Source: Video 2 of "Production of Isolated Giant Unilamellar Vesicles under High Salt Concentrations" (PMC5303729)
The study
A methods paper comparing ways of making giant unilamellar vesicles (GUVs; single-bilayer lipid vesicles larger than 1 µm) in water, sugar solutions and salt-containing buffers. No cells are involved; the membranes are synthetic.

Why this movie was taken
It illustrates PVA-assisted swelling. A lipid solution is spread on a dried, spin-coated polyvinyl alcohol (PVA) film on a cover glass, the solvent is removed under vacuum, and buffer is added at room temperature. The lipid is DOPC; the paper's standard mixture includes 0.02 mol-% Atto532-DOPE, a fluorescent lipid, so brightness reports where lipid is. Wide-field fluorescence, 532 nm excitation; single panel, greyscale, so out-of-focus light contributes. The focus is moved between planes during the recording, so some changes in appearance may come from refocusing. The exact buffer is not stated in the caption (the text cites the movie when discussing Bilayer buffer and PBS). No clock is printed and the frame interval is not given. Scale bar 10 µm.

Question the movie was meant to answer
What happens to the lipid film on PVA after buffer is added, and what is seen at different focal heights?

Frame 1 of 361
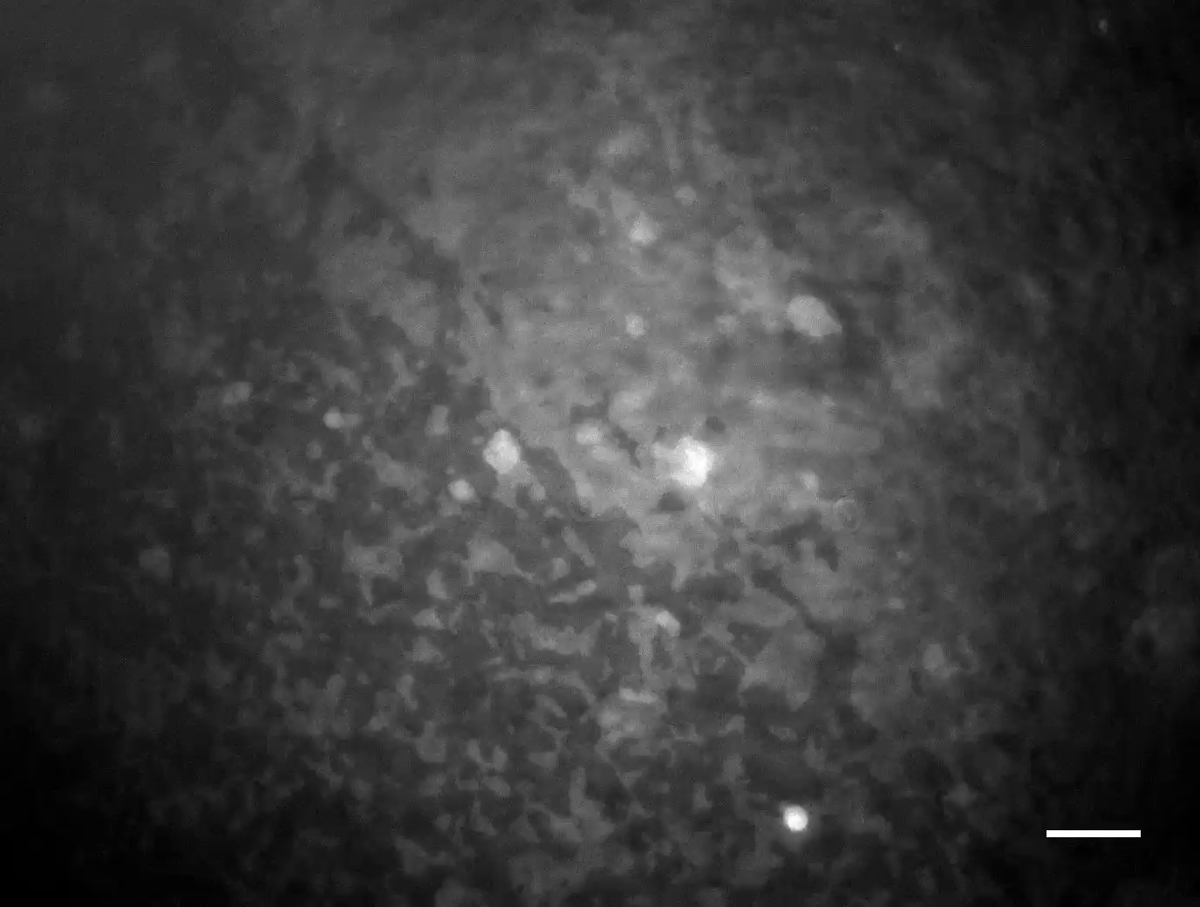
The system is a dried film of DOPC, a phospholipid whose bilayers are fluid at room temperature, lying on a polyvinyl alcohol (PVA) film on glass. In such films the lipid typically stacks as many bilayers. When buffer arrives, water enters between the bilayers and the PVA beneath them swells and partly dissolves. In other work, salt strengthens the adhesion between stacked bilayers, and DOPC without a polymer gave less than 1% giant vesicles in salty buffer; osmotic pressure from the dissolving polymer is proposed to offset that adhesion and help bilayers bud (PMC10116648). The movie asks whether this film still swells into vesicles and what sits at each height above it.

Here the lipid still lies mainly as a flat, uneven film. Atto532-DOPE, if the standard mixture was used, reports sharp-edged patches a few micrometres across, broken up on one side and merging into a broader sheet near the centre. The brightness steps probably mark different numbers of stacked bilayers, with the darker gaps holding less lipid. Compact bright spots up to about 5 µm are probably thicker lipid clumps or unresolved multilayered buds. One faint ring, about 2–3 µm wide, beside the central sheet may be a small vesicle, but clear giant vesicles are not evident at this focal plane. The dimmer margins probably reflect uneven illumination rather than less lipid.

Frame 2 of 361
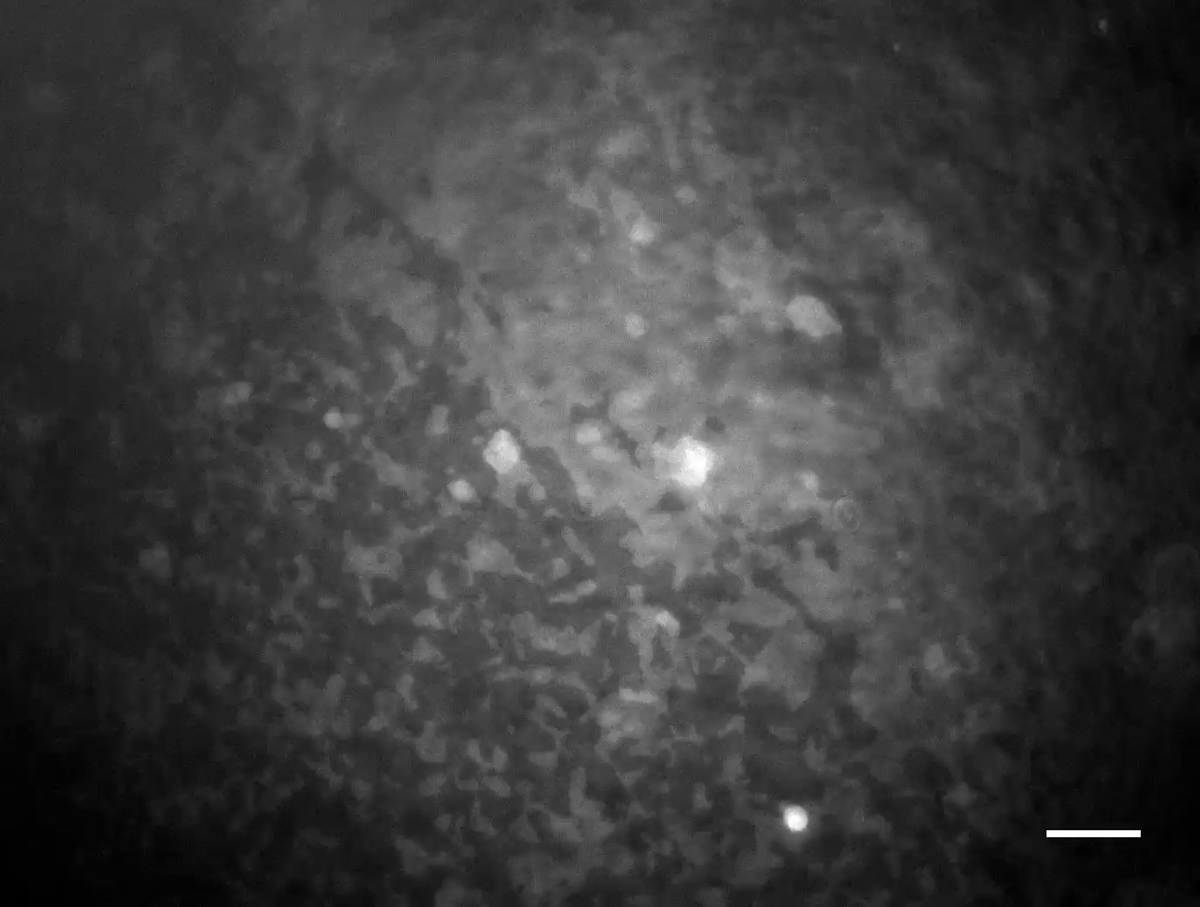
The lipid film does not visibly reorganise over this single frame step: the patches, the gaps between them and the bright clumps keep their outlines and positions, and no new bud or vesicle appears. With the frame interval unknown, this sets no swelling rate. It shows only that any swelling here is slow compared with one frame, or not resolved at this height.

DOPC molecules diffuse freely within a fluid bilayer, so steady patch borders do not mean the lipid itself is still. Whole bilayer edges are probably held by contact with the PVA or neighbouring layers, and would shift only as water separates the stack.

The faint ring beside the central sheet stays in place, so it is a real structure rather than noise. It could be a small vesicle attached to the film, but an out-of-focus particle can also produce a ring.

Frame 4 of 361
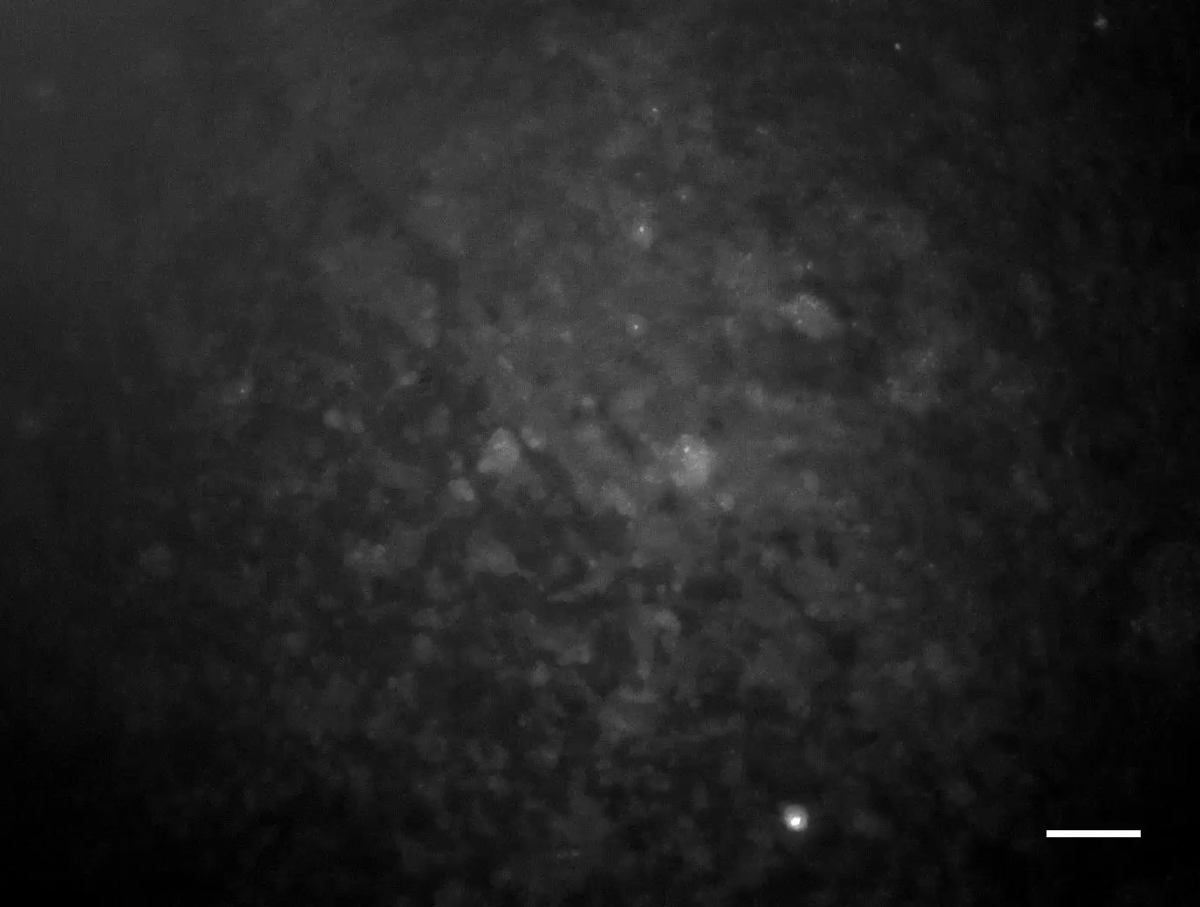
The lipid film begins to reorganise here, most plausibly because water is entering it. At first Atto532-DOPE falls evenly to about three quarters in a single frame step, with patch outlines unchanged; that fits weaker excitation or bleaching better than lipid loss. Then, within one more step, many patch borders soften or vanish, the fragmented region loses contrast, and submicrometre bright points appear on the sheet and thicker clumps. The large clumps keep their places, so this is the same film.

Hydration would loosen bilayer edges from the PVA and let DOPC spread or fuse across gaps; the points are probably small buds or lipid aggregates. A focus shift could also blur the edges and reveal points at another height. The film dims further in this second step, but excitation, focus and bleaching could all contribute, so the dimming does not measure lipid leaving. No giant vesicle is evident.

The faint ring is gone, weakening the vesicle reading. The earlier stillness may also simply precede wetting, so it should not be taken as slow swelling.

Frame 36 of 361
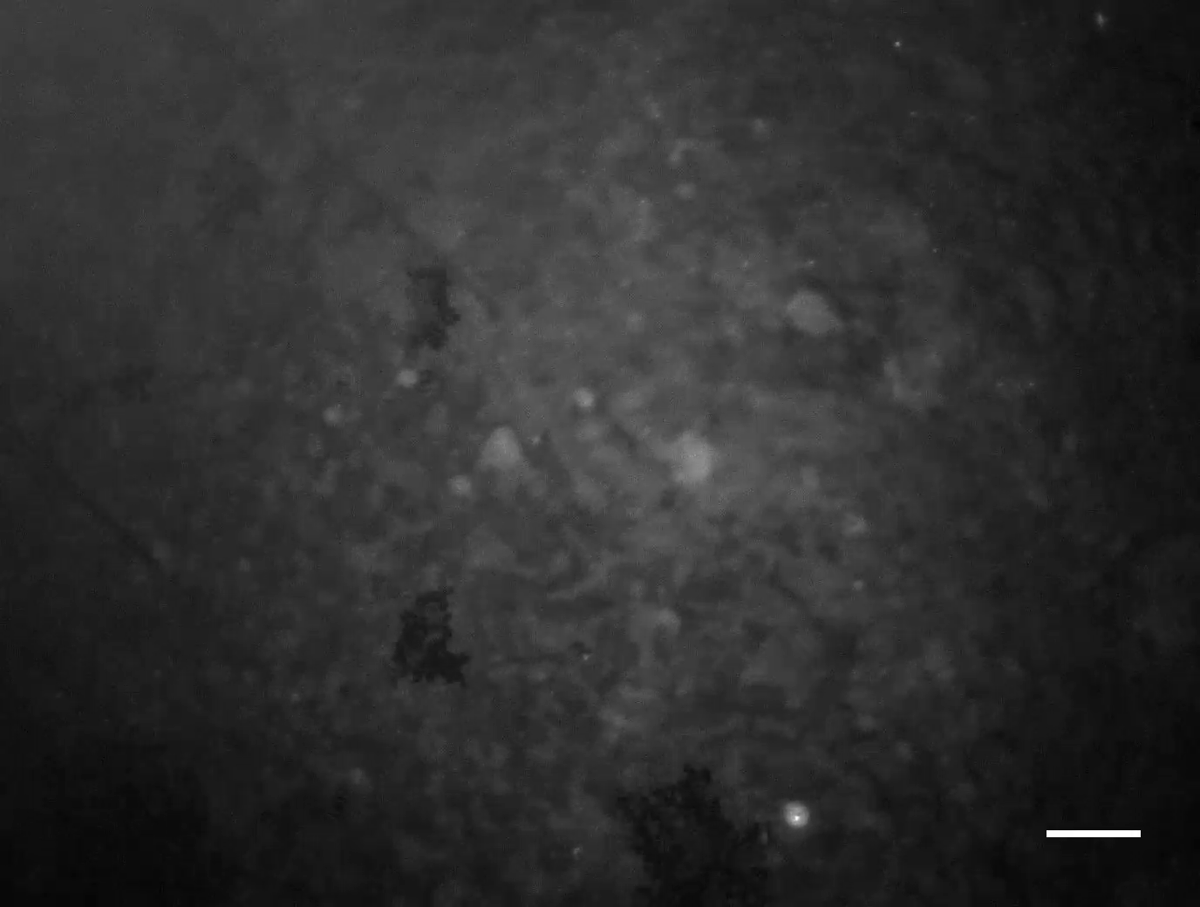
The hydrating film first buds, then tears. Rounded Atto532-DOPE-rich bodies about 2–3 µm across appear beside the central clumps and across the sheet, probably where water pushes bilayers upward. This supports the earlier hydration reading. Most then fade or vanish while the film grows more uniform; they may have flattened or fused back into it, detached, or left focus. Overall film brightness stays level meanwhile, so the earlier dimming was not the start of steady bleaching or lipid loss.

From about frame 28, jagged dark holes nucleate one after another as spots 3–5 µm wide and spread over the next few frames: first near the field margin, growing to about 17 by 15 µm, then in the fragmented region (about 8 by 10 µm), and last beside the central sheet (about 6 by 8 µm). Such sharp, local, spreading loss fits neither bleaching nor refocusing, so at least the upper bilayers have probably ruptured, with their lipid retracting into the surrounding film. The ragged edges suggest a membrane pinned at many points; a freely fluid edge would round off under line tension. In other work, the upper of two adhering bilayers ruptures in branched patterns linked to pinning sites (PMC5102442). Swelling PVA or osmotic stress could supply the tension. No clear giant vesicle is visible yet.

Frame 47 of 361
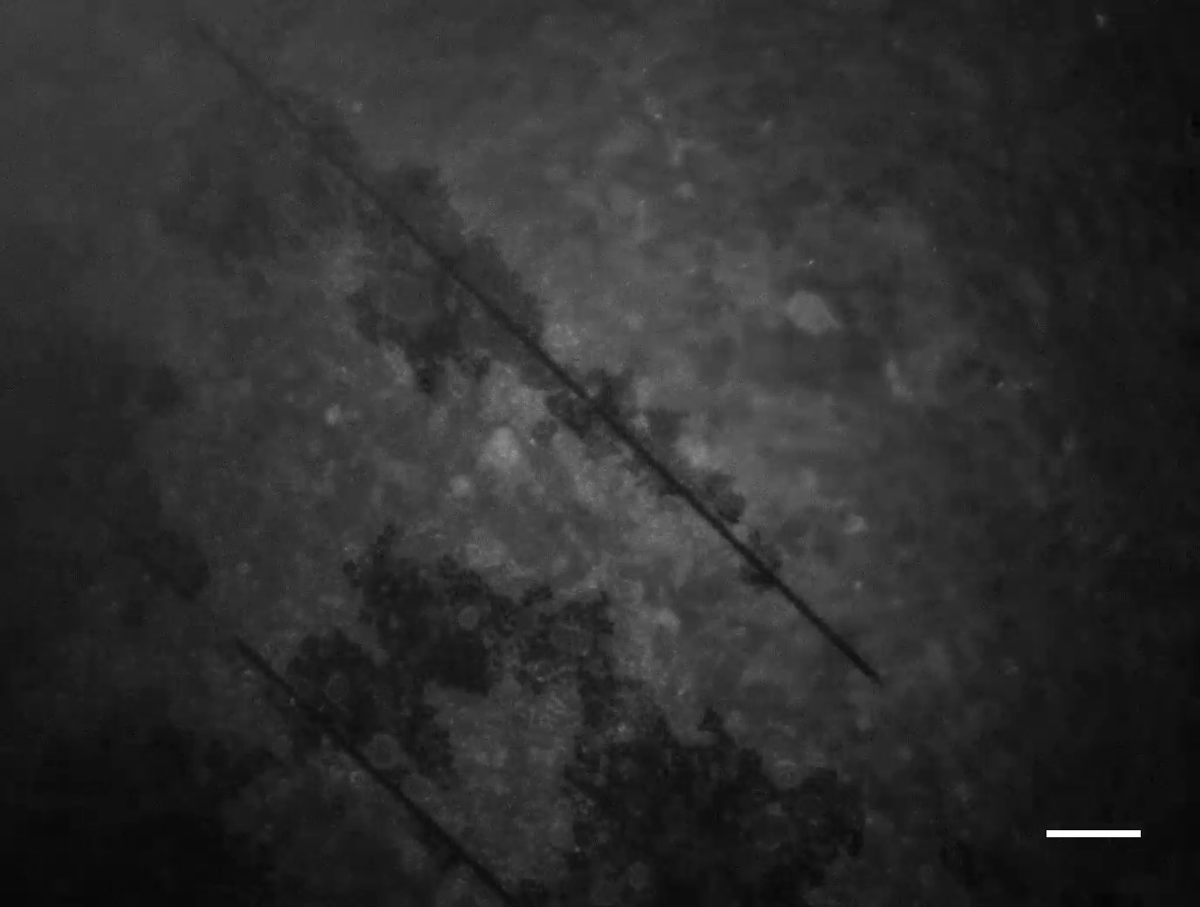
The lipid film is now failing along straight lines, which points to the PVA beneath it. One dark line starts beside the hole near the central sheet and lengthens from about 15 to 100 µm, crossing the patches without deflecting, and a near-parallel second line appears. A fluid DOPC membrane would not be expected to split so straight, so the swelling PVA is probably cracking or wrinkling. Much of the path was already slightly darker than its surroundings, in places from the first frame, so the line probably follows an existing scratch or coating streak.

Ragged gaps sprout along the first line after it passes, so it probably releases or stretches the overlying bilayers. It is not the only trigger, because the first holes opened before it darkened, some of them well away from it. Those holes also widen and begin to merge, supporting rupture under tension. Finely granular Atto532-DOPE brightens beside some gaps, consistent with retracted lipid collecting there. One central clump fades as the line approaches, and a bright bud vanishes as a hole reaches it.

Faint rings about 2–4 µm wide now show within the gaps. They are probably small vesicles or attached buds, but wide-field images cannot show whether they are closed or unilamellar.

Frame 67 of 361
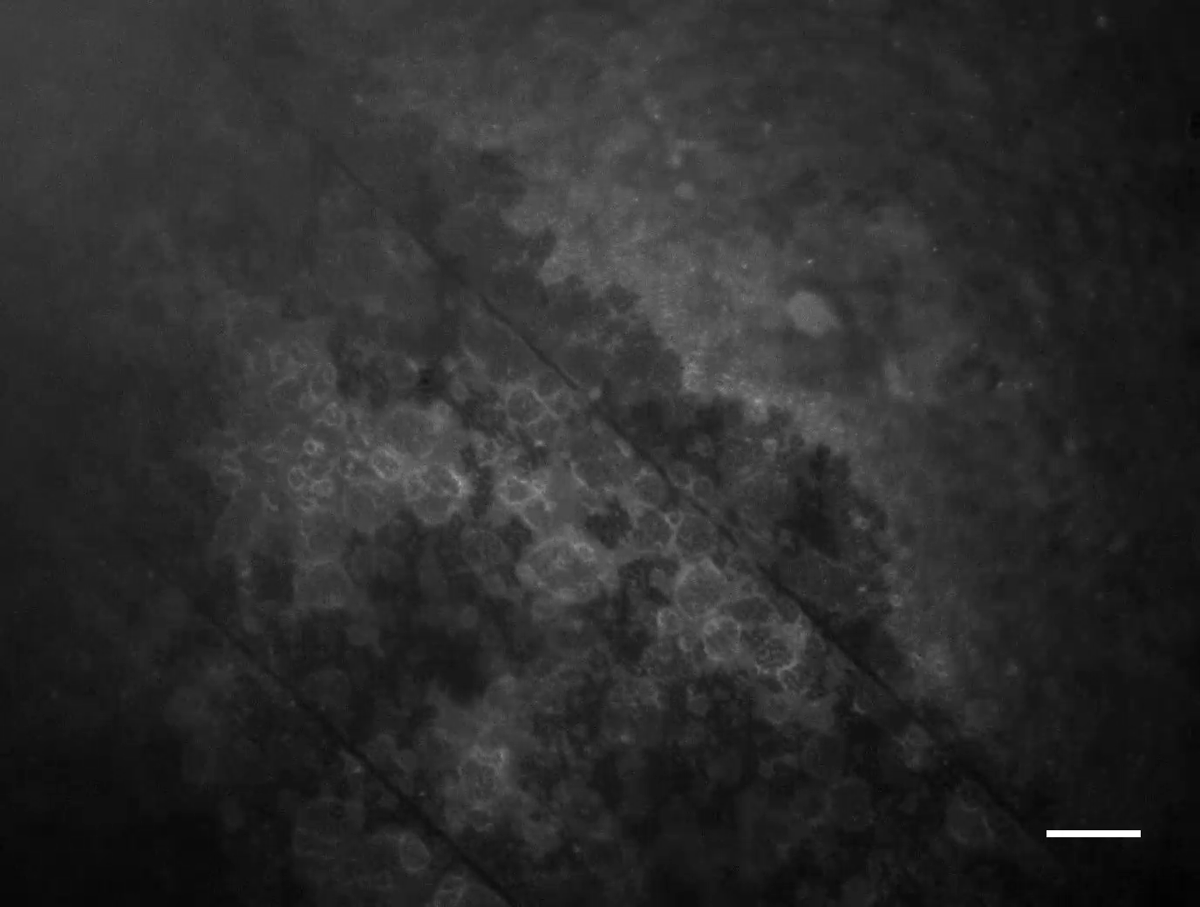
The lipid film is now converting into closely packed, vesicle-like compartments, the first clear sign of giant-vesicle formation. In the strip between the two lines, Atto532-DOPE goes from grainy texture to small rings, then to fewer, larger outlines, many 3–6 µm and a few near 9 µm wide. Water is probably inflating buds between bilayers while neighbours fuse; a focus change could sharpen rims but would not readily explain this steady coarsening. Shared polygonal borders suggest crowded membranes still attached to the film, and closure or unilamellarity remains unproven.

The ragged front beyond the first line advances to roughly 8–14 µm from it, keeping a granular edge, while the film farther out stays flat. The front spreads even while the line's tip pauses; the tip later extends about 25 µm. The crack may therefore start detachment, with water entry or tension sustaining it. Faint rings inside the dark gaps refine the rupture reading: these areas still hold some membrane, and part of the film may have lifted rather than torn.

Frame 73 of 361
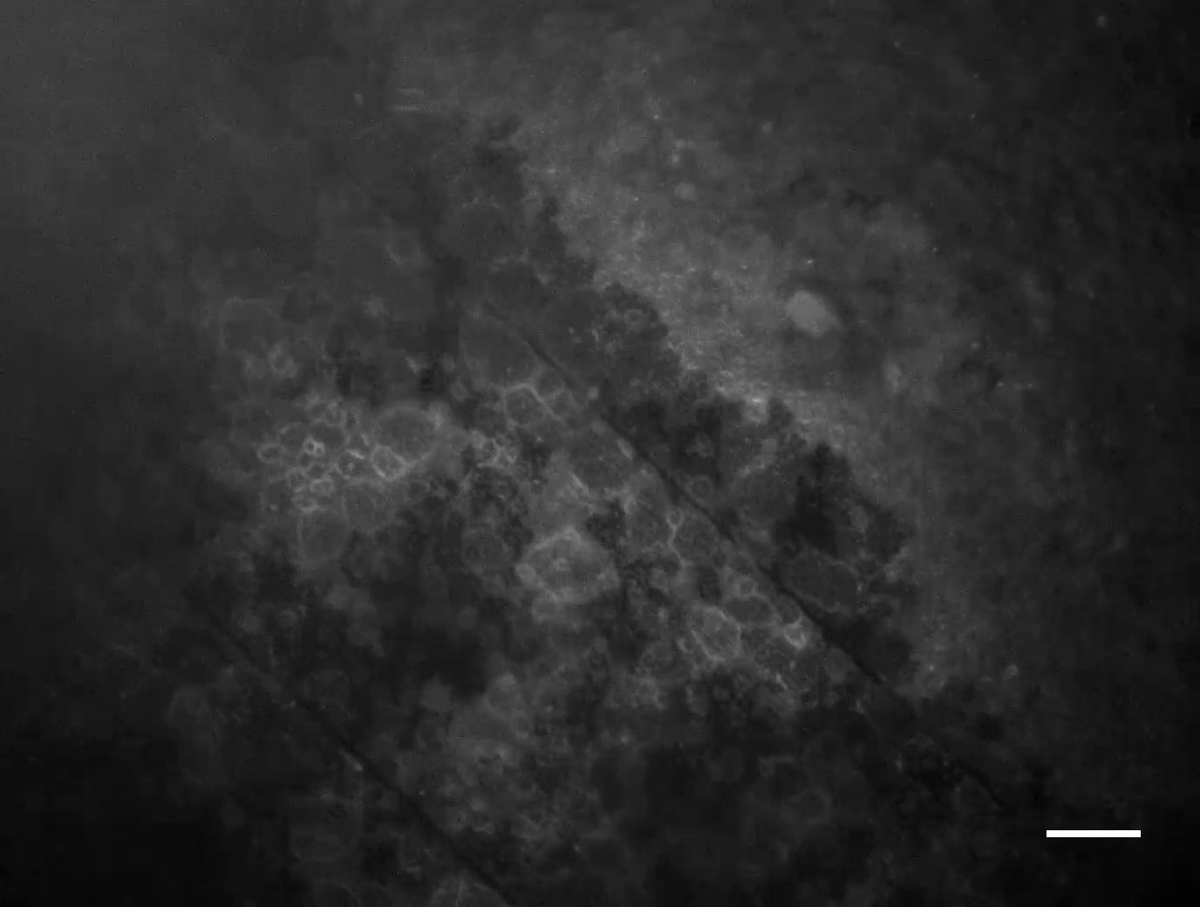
The vesicle-like compartments keep remodelling by swelling and probably fusing, and the process has spread to the far side of the first line. In the left cluster, rims sharpen and outlines of roughly 6–8 µm emerge beside rings still only 2–3 µm wide. Beyond the line, rings and an oval outline about 8 µm long now show in the strip that had gone dark. This strengthens the view that membrane remained there and is now inflating. The large central compartment, about 10 µm across, persists, but several rims nearer the line fade or are replaced, as fusion, collapse or lifting out of focus could produce.

The ragged front advances a few micrometres, mostly at its upper end, so detachment continues. The upper part of the line fades, perhaps because swollen PVA closes the crack or membrane bulges over it. Points on the flat film stay sharp, arguing against a large refocus. The brief dip in overall brightness does not show lipid loss.

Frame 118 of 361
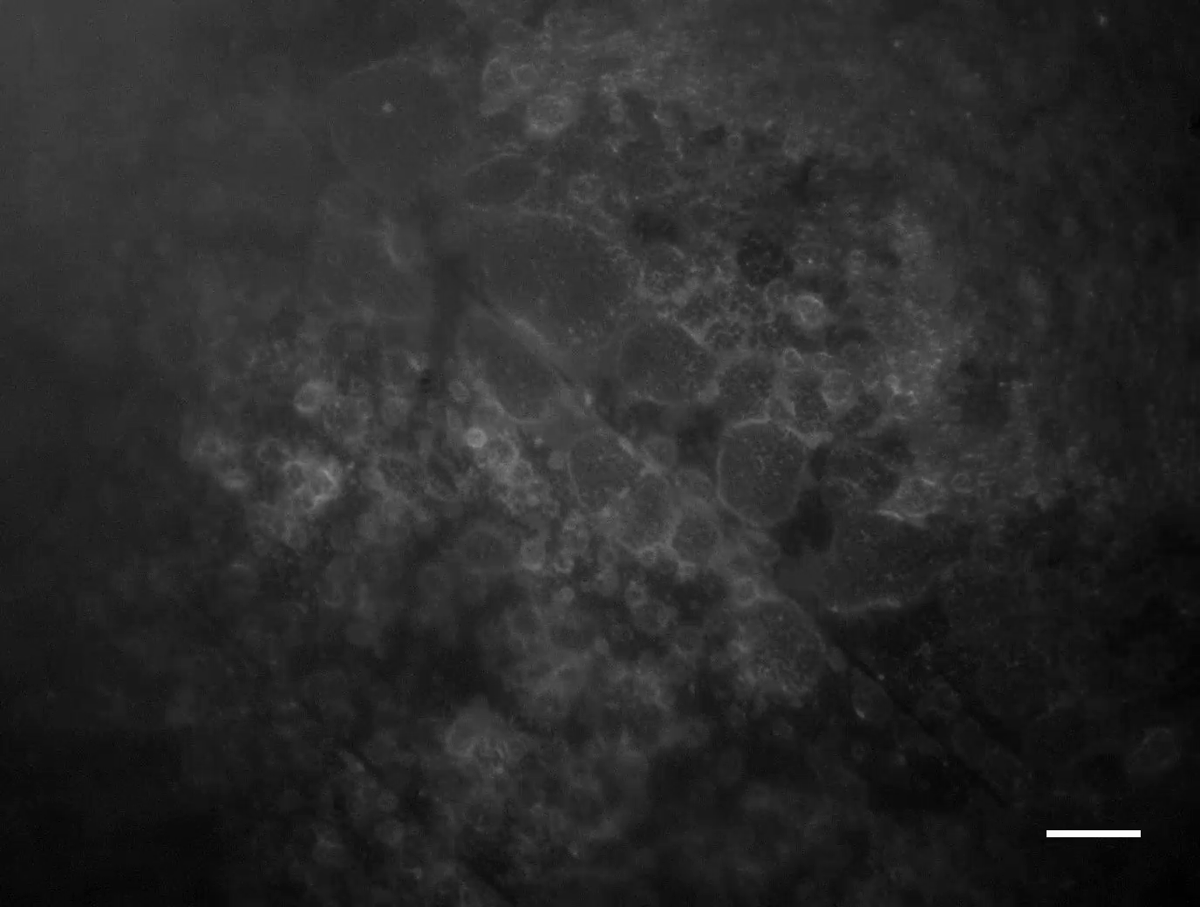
The film beyond the first line now goes from flat lipid to inflating membrane, with large compartments behind the front. The front first erodes gradually, then dark gaps open ahead of it and within a few frames the granular sheet breaks into crowded rings, mostly 2–4 µm wide. The clump there becomes a ring, suggesting it was a lipid store that water has swollen.

Nearer the line, a diffuse patch gains a smooth rim and becomes a compartment about 9 by 11 µm; fainter outlines reach 14–16 µm. Smooth rims suggest membrane freed from the pinning that made earlier edges ragged. Atto532-DOPE specks inside may be lipid left on the PVA. Swelling and fusion probably both contribute, but no single merger is clear.

On the older side, the central 10 µm compartment disappears early and polygonal rims blur, so vesicles there may have risen, merged or collapsed; refocusing could contribute. Membrane now partly obscures the line, favouring bulging over it.

